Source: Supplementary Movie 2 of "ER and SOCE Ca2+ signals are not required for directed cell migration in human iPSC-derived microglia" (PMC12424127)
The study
The authors grow microglia from human induced pluripotent stem cells (iMG), release the purinergic agonist ADP from a micropipette, film the cells, and test what calcium signals do in their movement.

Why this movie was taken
It is a feasibility test of filming two iMG populations in one dish. Each was loaded with a different CellTracker dye (green CMFDA or orange CMTMR, shown red), then mixed 1:1 on fibronectin-coated glass. The dyes only mark which population a cell belongs to; they do not report calcium. Yellow is green and red overlapping. The methods cite this movie for wild-type (green) and ORAI1 knockout (red) cells, but its caption does not name genotypes, so that is unsure. In the standard setup the pipette tip is at the centre of the field and gives 20 ms puffs of 50 µM ADP at 0.5 Hz after a baseline; the start of ADP is not marked here. Single panel, about one image per 30 s, clock 0 to 59.5 min. Scale bar 100 µm.

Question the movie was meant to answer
Can two populations be followed together over time during ADP delivery, and how does each behave?

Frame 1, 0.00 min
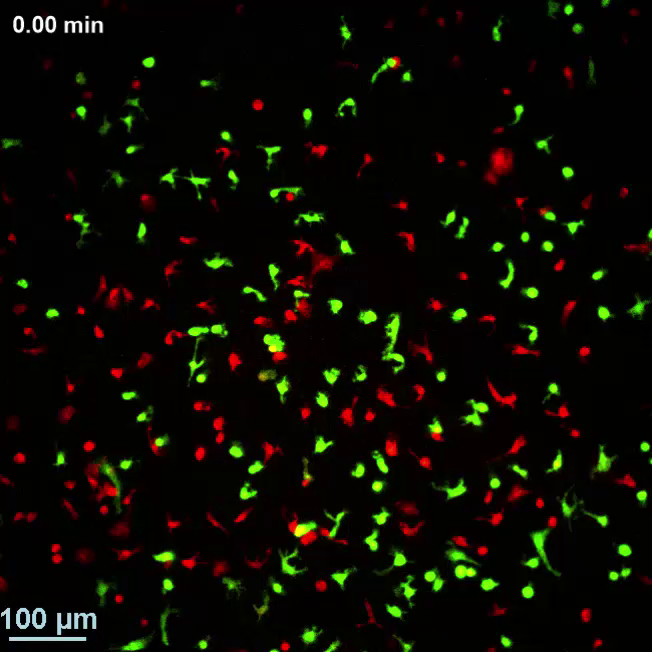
These are human stem cell-derived microglia, the brain's motile immune cells, crawling on fibronectin, which they probably grip through integrins while actin pushes the front forward and myosin retracts the rear. In other work, microglia sense ADP, formed largely from ATP that damaged cells release, mainly through the Gi-coupled receptors P2Y12 and P2Y13. In cultured microglia these steer whole-cell movement partly through PI3K, and ADP chemotaxis needs integrin β1 (PMC7769883). In stem cell-derived microglia, ADP also releases calcium from the ER, and Orai channels then prolong the calcium rise (PMC8906810); mouse microglia lacking STIM1, the sensor that opens these channels, migrate poorly toward ATP (PMC5331284). If one population here lacks ORAI1, which is unconfirmed, the mixture would test how that sustained entry shapes movement, with both populations sharing the same ADP gradient.

At this moment the CMFDA and CMTMR cells are interspersed across the dish, with no crowd at the centre, where the pipette tip would normally sit, so no recruitment is evident yet. Both populations include compact, rounded cells and elongated or branched ones with tails and protrusions, and these point in many directions, as expected of cells without a shared cue. The few cells with both signals probably overlap or touch, though uptake of labelled material is possible. One still frame cannot show speed or direction, so it serves as the positional baseline.

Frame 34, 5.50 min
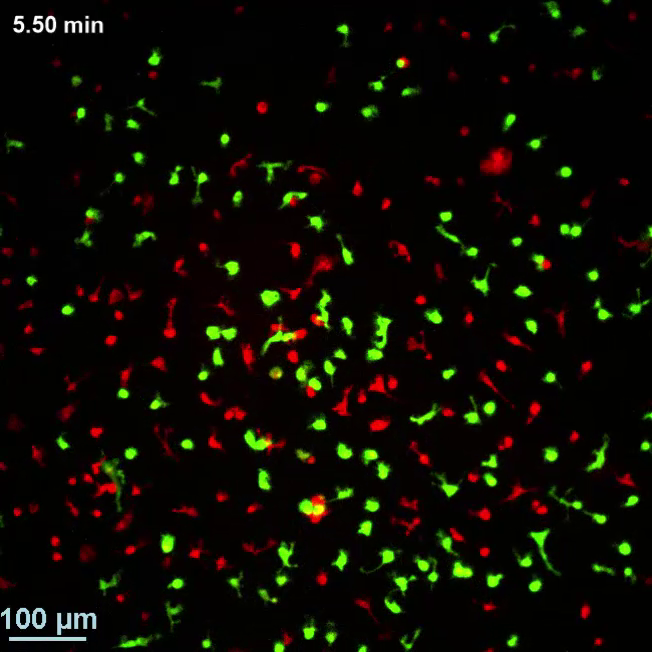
The microglia are already crawling inward from every side. Within the first two minutes, CMFDA and CMTMR cells out to roughly 250 µm move toward the centre at about 3 µm/min on average. Over the next few minutes cells at 250–350 µm join, then more weakly those near 400 µm, while more distant cells barely move. A cue spreading outward from the middle would fit this, with P2Y12/13–Gi signalling probably biasing actin growth toward the source. Convergence from all sides rules out whole-field drift. It also means the clip shows no clear ADP-free stretch, so ADP was probably on from near the start. No dense central cluster has formed.

Movement comes with reshaping: one long-branched CMFDA cell left of centre drew in its process within about a minute, as actomyosin contraction would do.

Some dual signal is contact, because a CMFDA cell travels until it overlaps a branched CMTMR cell. Two dim cells, however, one left of centre and one below it, keep both dyes throughout, making uptake or dye transfer more plausible there.

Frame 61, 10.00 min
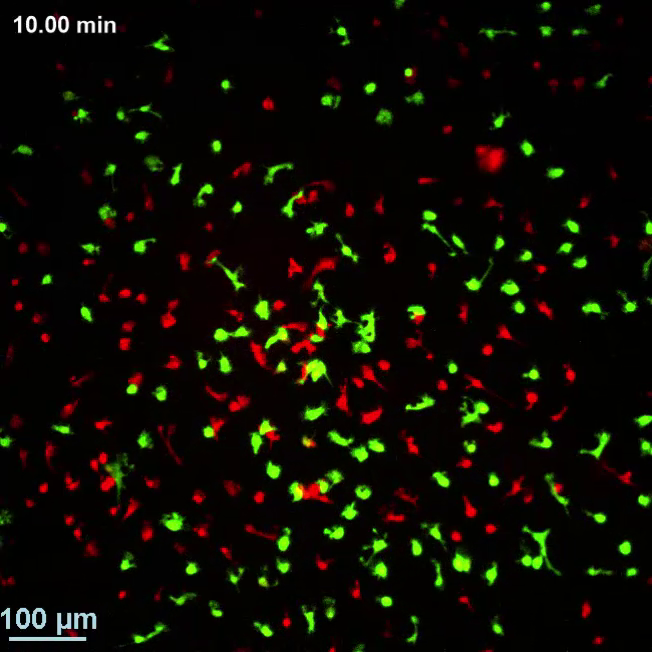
The microglia now behave like a population reading a shared cue: both CMFDA and CMTMR cells converge on the middle from the left, right and below. A typical cell advances about 15 µm in 4.5 min, and the faster ones up to 30 µm. Cells 320–440 µm out now move inward at nearly 3 µm/min, as fast as those nearer in and twice their earlier rate, so the responding zone has widened, as expected if ADP diffuses outward. The response is uneven: cells above are slower and less directed, and a branched CMFDA cell at lower right stays put, which argues against whole-field drift.

Above and left of the centre, a CMFDA cell that had rounded up elongates, its broad end facing inward and a thin tail trailing, consistent with new front–rear polarity. The cell that had retracted its long process stays compact. Just below the centre, several CMFDA cells gather into a small cluster. Right of centre, a CMFDA cell overlaps a CMTMR cell and then separates, so that dual signal was overlap, not dye uptake. Both populations move inward at the same average rate.

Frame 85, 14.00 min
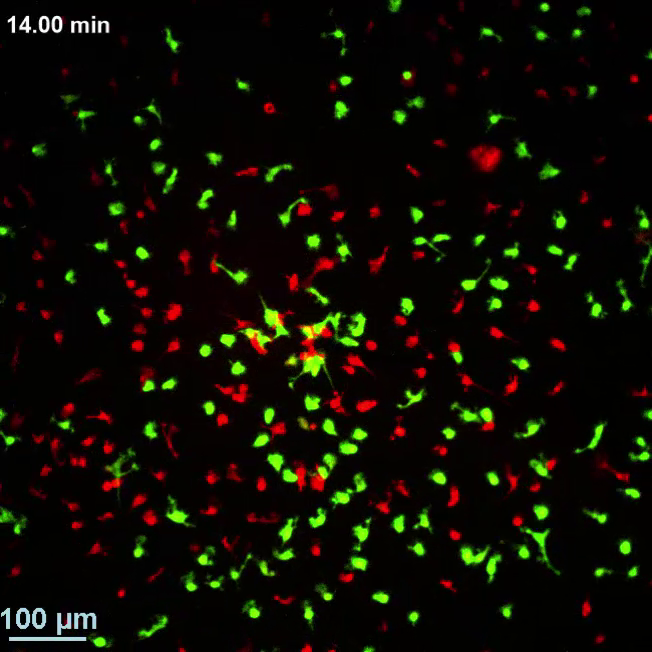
The ADP-directed gathering is now reaching its focus, with microglia piling up slightly left of and near the centre. CMFDA and CMTMR cells are mixed there and overlap extensively, so much of the new dual signal is crowding. The dim dual-dye cell below the cluster still carries both dyes as it moves inward, so it remains the better candidate for uptake or transfer.

Many cells from the left, right and below advance about 15–30 µm. One CMTMR cell right of centre covers roughly 40 µm, about 10 µm/min, and meets a CMFDA cell. Nearby cells above now shift inward too, while those far above still wander.

A star-shaped CMFDA cell in the cluster stays put and keeps long processes pointing outward. Near the source the ADP gradient may be too saturating to read, or adhesion and contact may hold arriving cells; the movie cannot separate these. The branched CMFDA cells at lower left and lower right barely travel, so responsiveness varies even within one population. No clear difference between populations is evident by eye.

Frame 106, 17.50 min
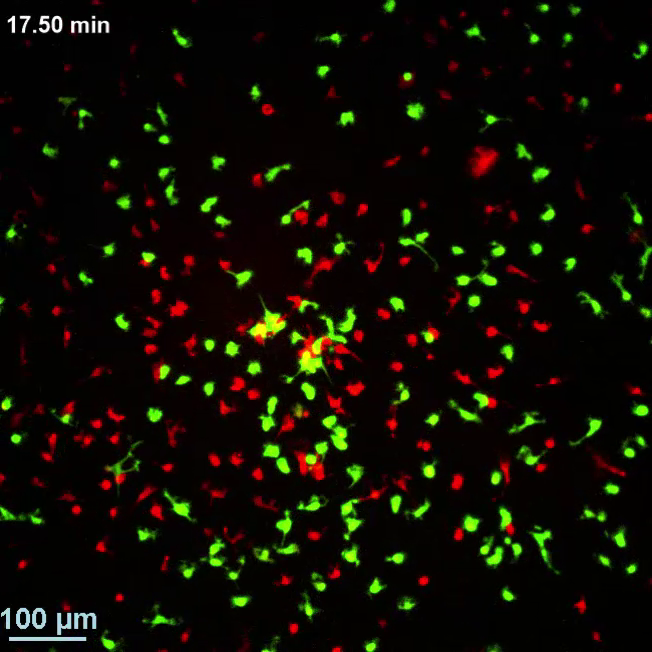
The microglia keep streaming toward the focus, and its crowd is compacting into two neighbouring knots, one left of centre and one near the middle, with CMFDA and CMTMR cells packed together in both. Cells about 400 µm out, including some near the bottom margin, continue inward. More telling, cells beyond about 440 µm on the right, which hardly moved in the first ten minutes, now approach at about 2.5–3 µm/min, consistent with a gradient that has continued to spread.

Contact does not necessarily stop a responding cell: right of centre, an overlapping CMFDA–CMTMR pair travels inward together by roughly 30–35 µm, near 10 µm/min. At lower right, a CMFDA cell covers about 45 µm and meets a CMTMR cell beside its path. Contact alone is therefore a weaker explanation for the halt at the focus; a saturated or locally flat ADP signal, or stronger adhesion, remains possible.

The star-shaped cell still holds its processes outward. The bodies of the branched cells at lower left and right stay anchored, but the lower-left one extends two processes toward the focus, the longer growing from about 35 to 50 µm, so it responds without crawling. The dim dual-dye cell creeps inward, so it remains motile. Neither population is clearly ahead.

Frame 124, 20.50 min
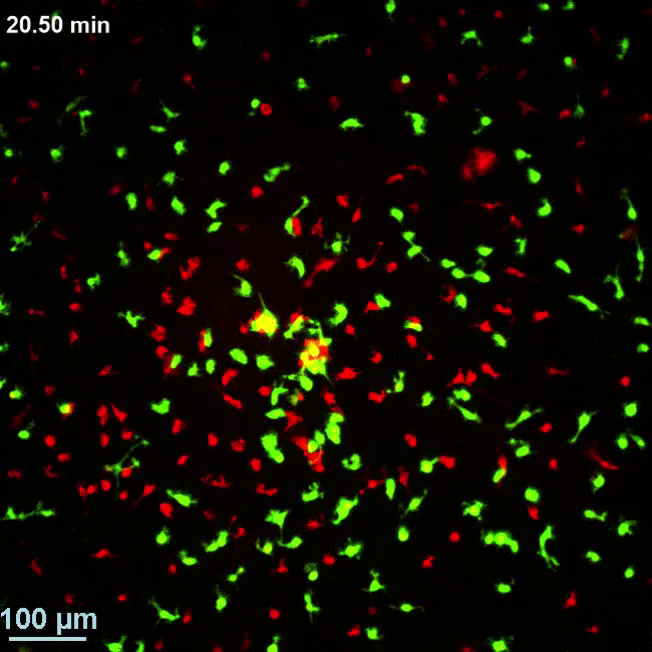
The microglia keep arriving while the two knots tighten, as if the gathering is shifting from travel to consolidation. In the left knot, the star-shaped CMFDA cell has lost most of its outward processes within the dual-signal mass and keeps one obvious process pointing away. In the middle knot, spiky CMTMR cells draw in around the CMFDA cells. Actomyosin retraction together with adhesion and crowding probably drives this, and piling up hides individual outlines.

Recruitment continues in both populations. A CMTMR cell right of and below the centre advances about 35–40 µm, near 13 µm/min, and a CMFDA cell farther below moves about 30 µm. The overlapping CMFDA–CMTMR pair right of centre travels on together, while another mixed pair separates as its CMFDA cell moves inward, so contacts differ in persistence. The dim dual-dye cell gains nearly 20 µm.

Not all stalling is at the focus: a mixed group about 150 µm below barely advances, which local adhesion or crowding might explain. The branched cells at lower left and right stay anchored. Neither population leads by eye.

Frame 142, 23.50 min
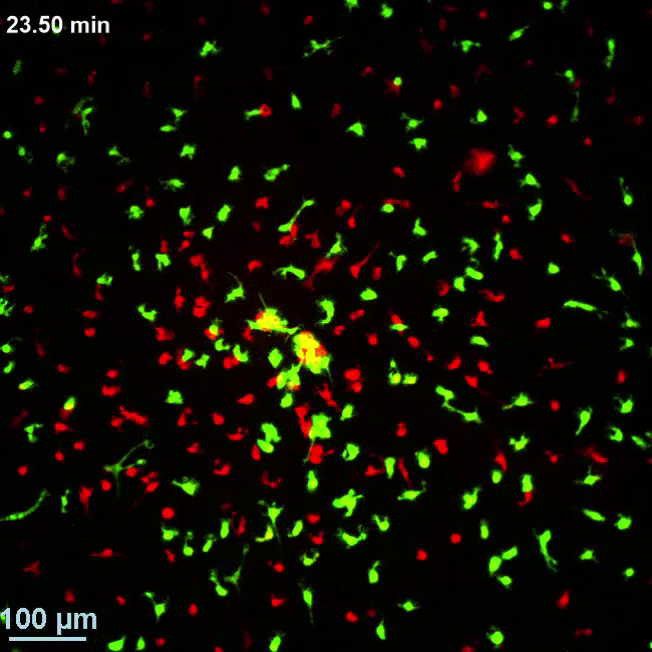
The microglia are linking the two ADP-associated knots without yet fusing them. CMFDA cells and processes that lay between them now form a nearly continuous bridge, while the middle knot becomes denser, with more extensive dual signal; the knots' centres have come about 10 µm closer but remain some 65 µm apart. Continued arrival, cell–cell adhesion and actomyosin contraction could all contribute; the overlap here mostly reflects stacking and does not show fusion.

Both populations still feed in. One CMFDA cell right of and below the centre advances about 35 µm, near 12 µm/min, and stops beside another CMFDA cell. The mixed pair farther up moves about 20 µm inward, still touching. The dim dual-dye cell reaches a mixed group just under the middle knot and can no longer be followed cleanly.

The stall about 150 µm below was only partial: some CMFDA cells there shift upward, one with a thin trailing tail, while another leaves the group. Contact there is therefore reversible. The bodies of the branched cells at lower left and right remain anchored, though the lower-left one now holds two inward processes, the longer about 60 µm. Neither population leads by eye.

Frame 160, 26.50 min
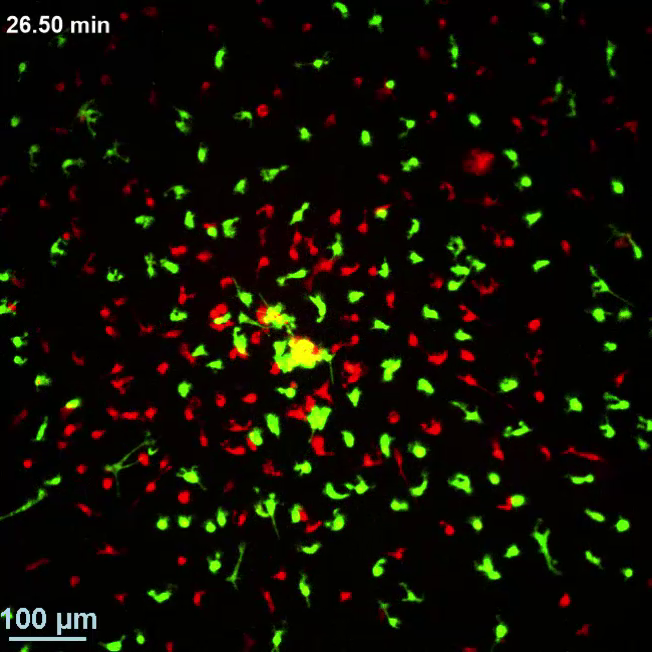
The microglia are consolidating around the middle knot, which now looks like the main collecting site. It absorbs the CMFDA cells that had lain just below and to its left, and its dual-signal core broadens as cells crowd or stack. The left knot remains recognisable and its dual-signal area shrinks somewhat, while the gap between the knots narrows only a few micrometres, so the bridge has hardly drawn them together. Adhesion within each knot may resist merging, or local ADP may no longer pull one toward the other.

Recruitment continues and now includes cells above that had responded weakly. Several CMFDA cells at upper left, some about 400 µm out, shift roughly 15–20 µm inward. Cells at this distance were already being drawn in elsewhere, so this looks more like a late response on the upper side than a wider zone. Nearer in, contacts form and break: two CMFDA cells right of the knot join and creep inward together, while a close CMFDA pair below separates. Another CMFDA cell climbs from below, then slows beside a trailing tail of the lower cluster.

The branched cells at lower left and right keep their bodies anchored. CMTMR cells remain packed around both knots, with no population clearly ahead by eye.

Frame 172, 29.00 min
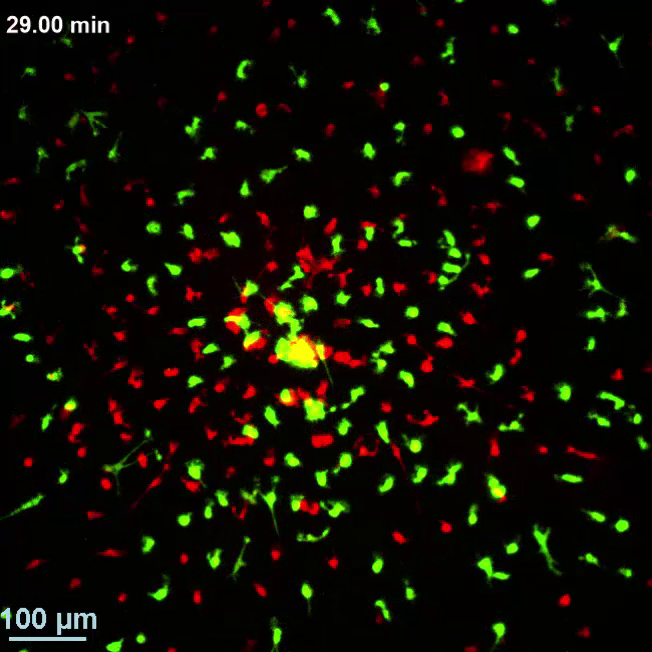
The microglia are still recruiting while the bridge between the two knots thickens. The left knot shifts about 10–15 µm, mostly sideways, so its gap to the middle knot narrows by only about 5 µm as CMFDA cells fill it. Active crawling could do this as well as adhesion and contraction. The middle knot becomes a broad, smoother-edged dual-signal mass, probably from cells stacking, and CMTMR cells from its right side reach its edge.

Inward movement strengthens, especially above, where cells out to about 440 µm now average 4–5 µm/min, against about 3 earlier; one CMFDA cell nearly 400 µm from the knot advances about 30–35 µm, near 13 µm/min. Cells still farther out do not speed up, so this is a stronger response within the zone rather than a wider one, as a steepening gradient could produce. On the left, a CMFDA–CMTMR pair travels about 20 µm inward together, and a mixed pair at lower right gains about 30 µm.

Right of the knot, neighbouring CMFDA cells separate instead, so contacts remain reversible there. The branched cells at lower left and right keep their bodies anchored, while the lower-left one's longer process has reached about 70 µm. Both populations contribute at about 4 µm/min, with no clear leader.

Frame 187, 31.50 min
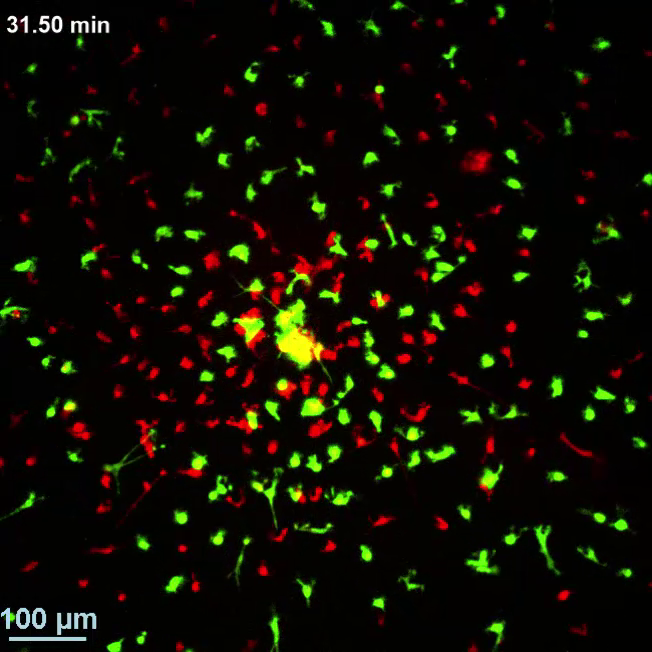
The microglia are turning their gathering site into a continuous, lobed aggregate. The CMFDA cells bridging into the middle knot from above and left are now joined broadly to its dual-signal core, and CMTMR cells on its right draw in against its edge. Crawling, adhesion and contraction could all contribute. A separate mixed group farther left compacts as its two CMFDA cells come together among CMTMR cells, but a gap from the main mass persists, so merging remains local.

Recruitment is undiminished. One CMFDA cell left of that group advances steadily by almost 30 µm, near 11 µm/min, and several above move inward by 15–25 µm, suggesting a still-readable cue. Right of the aggregate, a CMFDA cell and a CMTMR cell come into overlap, creating fresh dual signal without requiring dye transfer.

A branched CMFDA cell far to the right shortens its long process and shifts about 15 µm inward, so branching need not mean immobility. The branched cells at lower left and right remain anchored. Neither population leads by eye.

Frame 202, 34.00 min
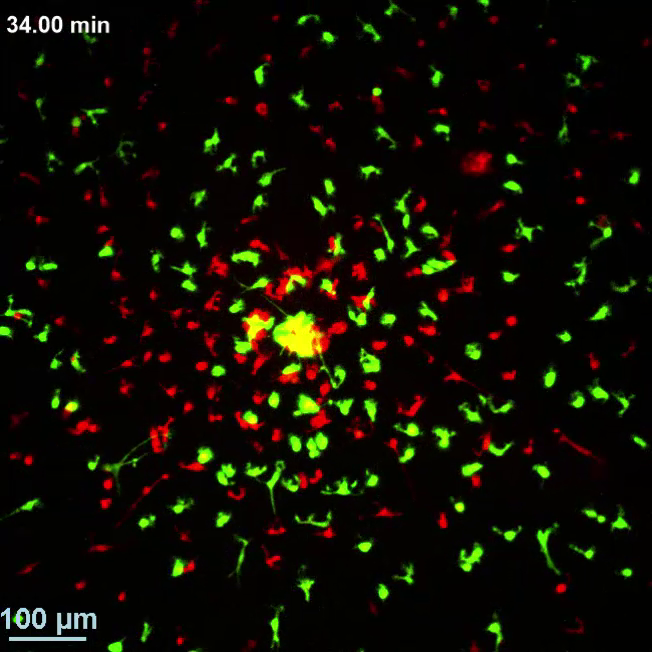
The microglia are now compacting their gathering site as well as feeding it. The lobed aggregate shortens along its long axis by roughly a third into a rounder mass, and its upper CMFDA-rich lobe becomes largely dual-signal. Cell–cell adhesion and actomyosin tension probably draw it together, with CMTMR cells crowding over or under CMFDA cells; dye uptake is not excluded. The left mixed group shifts about 10 µm inward and its gap nearly closes, while CMTMR cells gather around a curved CMFDA cell above.

The mass keeps thin processes extended. One CMFDA cell below and to the right crawls up and touches such a process, though whether this guides it is unclear.

Recruitment continues: three CMFDA cells below advance side by side by about 20–25 µm, near 9 µm/min, and two end in contact. On the left, another gains about 25 µm. The anchored branched cells at lower left and right still do not travel, and neither population leads by eye.

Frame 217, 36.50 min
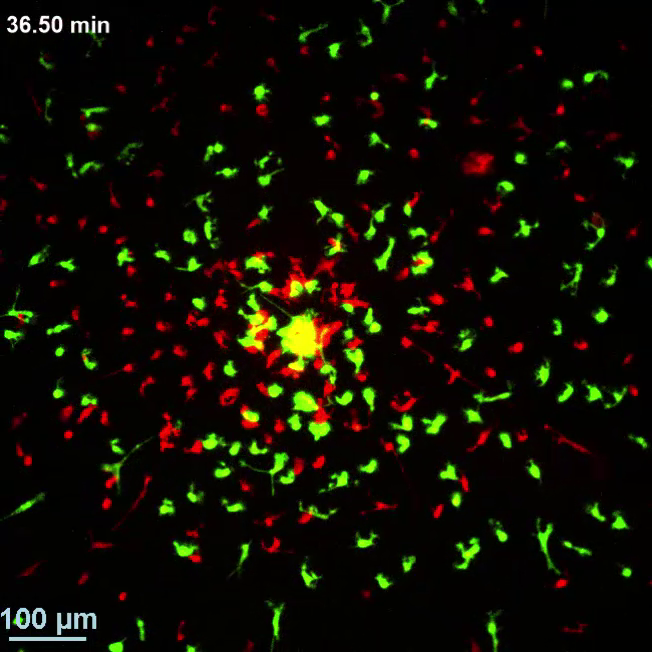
The microglia keep feeding the ADP focus, but the main aggregate has largely stopped compacting. Its dual-signal core holds its size, so new arrivals mostly build a rim around it. CMTMR cells spread spiky against its right edge, and others above and to the right draw together into a patch. This probably reflects a packed centre, or an ADP signal there too uniform to steer by.

On the left, a CMFDA cell joins the mixed group, which loosens into more distinct cells and stays separate, so the narrowing gap I noted has not led to merging.

Recruitment continues in both populations. The three CMFDA cells below advance about 20–30 µm, near 10 µm/min, and stop against the lower cluster. Upper right, a CMFDA cell moves about 20 µm inward while coming to overlap a CMTMR cell; stacking explains this as well as uptake would. Several cells far to the left gain 20–25 µm, suggesting that the gradient remains readable there.

The branched cells at lower left and right keep their bodies anchored. The lower-left one withdraws one of its two inward processes within about a minute while the other, by now roughly 100 µm long, keeps advancing, as when one competing front wins. Neither population leads by eye.

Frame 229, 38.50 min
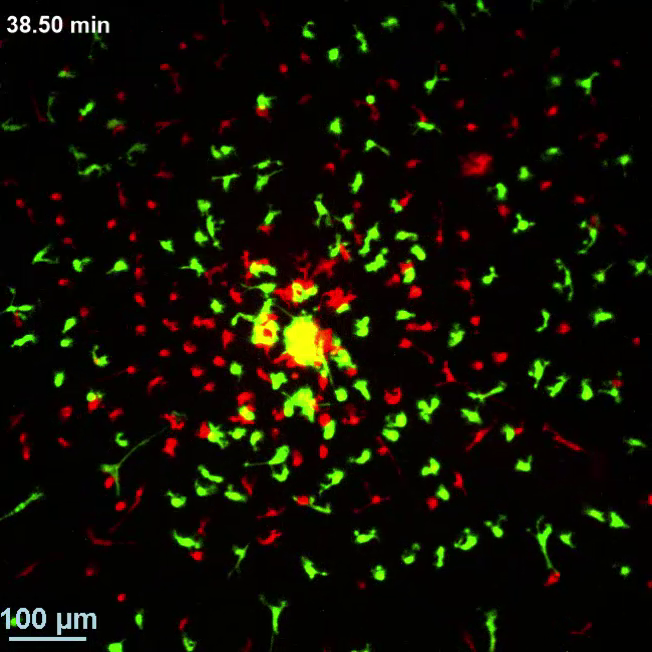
The microglia around the ADP focus are re-sorting into tighter local clusters. The left mixed group, which had loosened, pulls together as CMFDA cells curl into a ring around a CMTMR-marked centre, and a similar arrangement forms just above the core. This could be adhesive wrapping or stacking; engulfment is possible but not shown. The core also takes in neighbouring cells below and at lower right and lengthens slightly, so some of the rim is being incorporated. CMFDA cells in the lower cluster partly merge, while others stay separate.

Above and to the right, the overlapping CMFDA–CMTMR pair comes apart into distinct cells, supporting stacking over dye uptake there. Below, a CMFDA cell withdraws its downward process but keeps its sideways one.

Both populations still move inward, typically crawling at about 5 µm/min; only the fastest tenth, including some on the right, reach 10 µm/min or more. The lower-left branched cell's body stays anchored, yet its inward-pointing process lengthens by another 10–15 µm to more than 100 µm, so it may sense ADP without crawling. Neither population leads.

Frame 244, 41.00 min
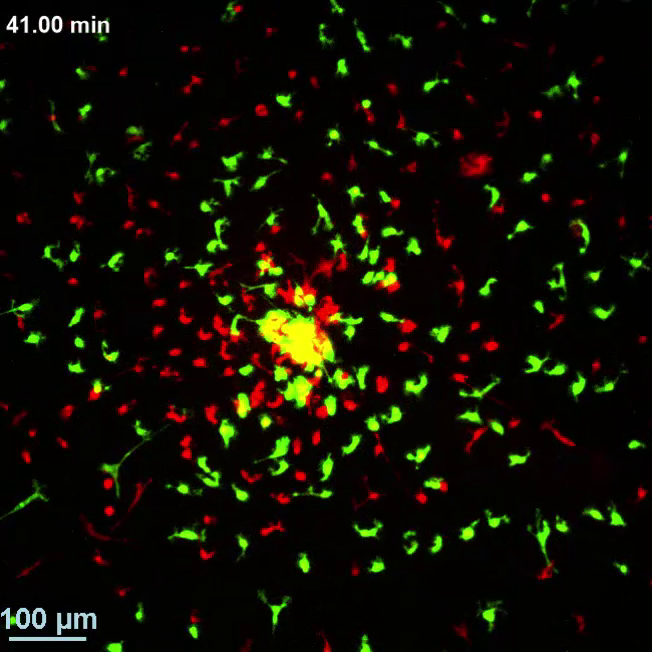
The microglia of the left mixed group are finally joining the main aggregate. The group slides about 10–15 µm inward, its contact with the core widens over roughly two minutes, and its CMTMR-marked centre becomes dual-signal as the ring fills in. Cell crawling, adhesion and actomyosin tension could each drive this. My earlier view that this group stays separate no longer holds, although stacked cells may still keep their individual boundaries. The small ring above also loses its ring shape within minutes, which favours shifting contacts over stable engulfment, without excluding uptake.

Recruitment persists. A CMFDA cell right of and below the focus advances about 35 µm, near 14 µm/min, and farther up, an overlapping CMFDA–CMTMR pair moves inward to line up with other CMFDA cells. CMTMR cells on the left also gain ground. The lower-left branched cell's body stays anchored while its thin process still creeps inward, adding about 10 µm, and another CMFDA cell crawls up beside that process. Neither population leads by eye.

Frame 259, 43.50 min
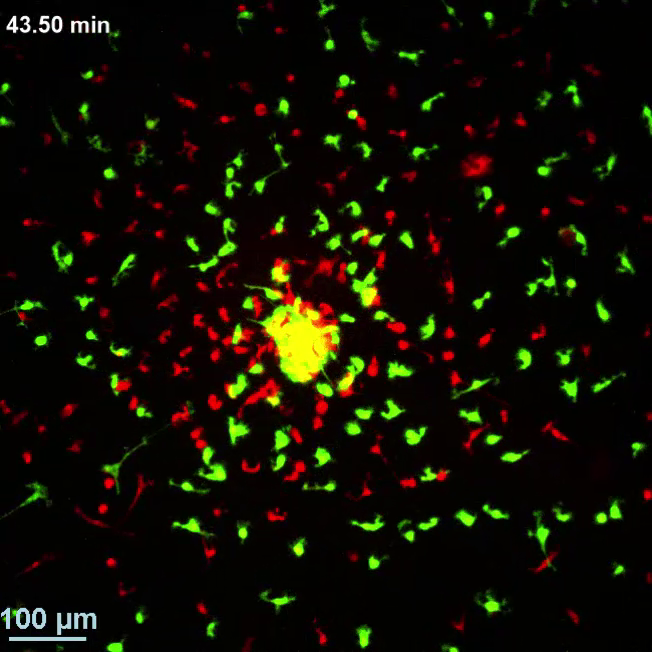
The microglia have now pulled the lower CMFDA-rich cluster into the main aggregate. The cluster creeps upward by roughly 25 µm, touches the core at about 42 min, and within another minute or so becomes a largely dual-signal part of it. The whole mass ends rounder and more compact, having also absorbed the left group's outline. Crawling probably brings clusters into contact, after which adhesion and actomyosin tension could round them up. CMTMR cells at the upper right draw in against the core and thin into a rim, so crowding and stacking still explain most of the overlap.

Joining is selective: a mixed pair just right of the merging cluster stretches alongside the core without entering it.

Recruitment continues in both populations. Upper right, CMFDA cells bunch over a CMTMR cell and the group moves about 35 µm inward, near 14 µm/min. CMTMR cells at lower left elongate toward the core. The CMFDA cell beside the lower-left branched cell's process crawls on past it, while that branched cell and the lower-right one remain anchored. Neither population leads by eye.

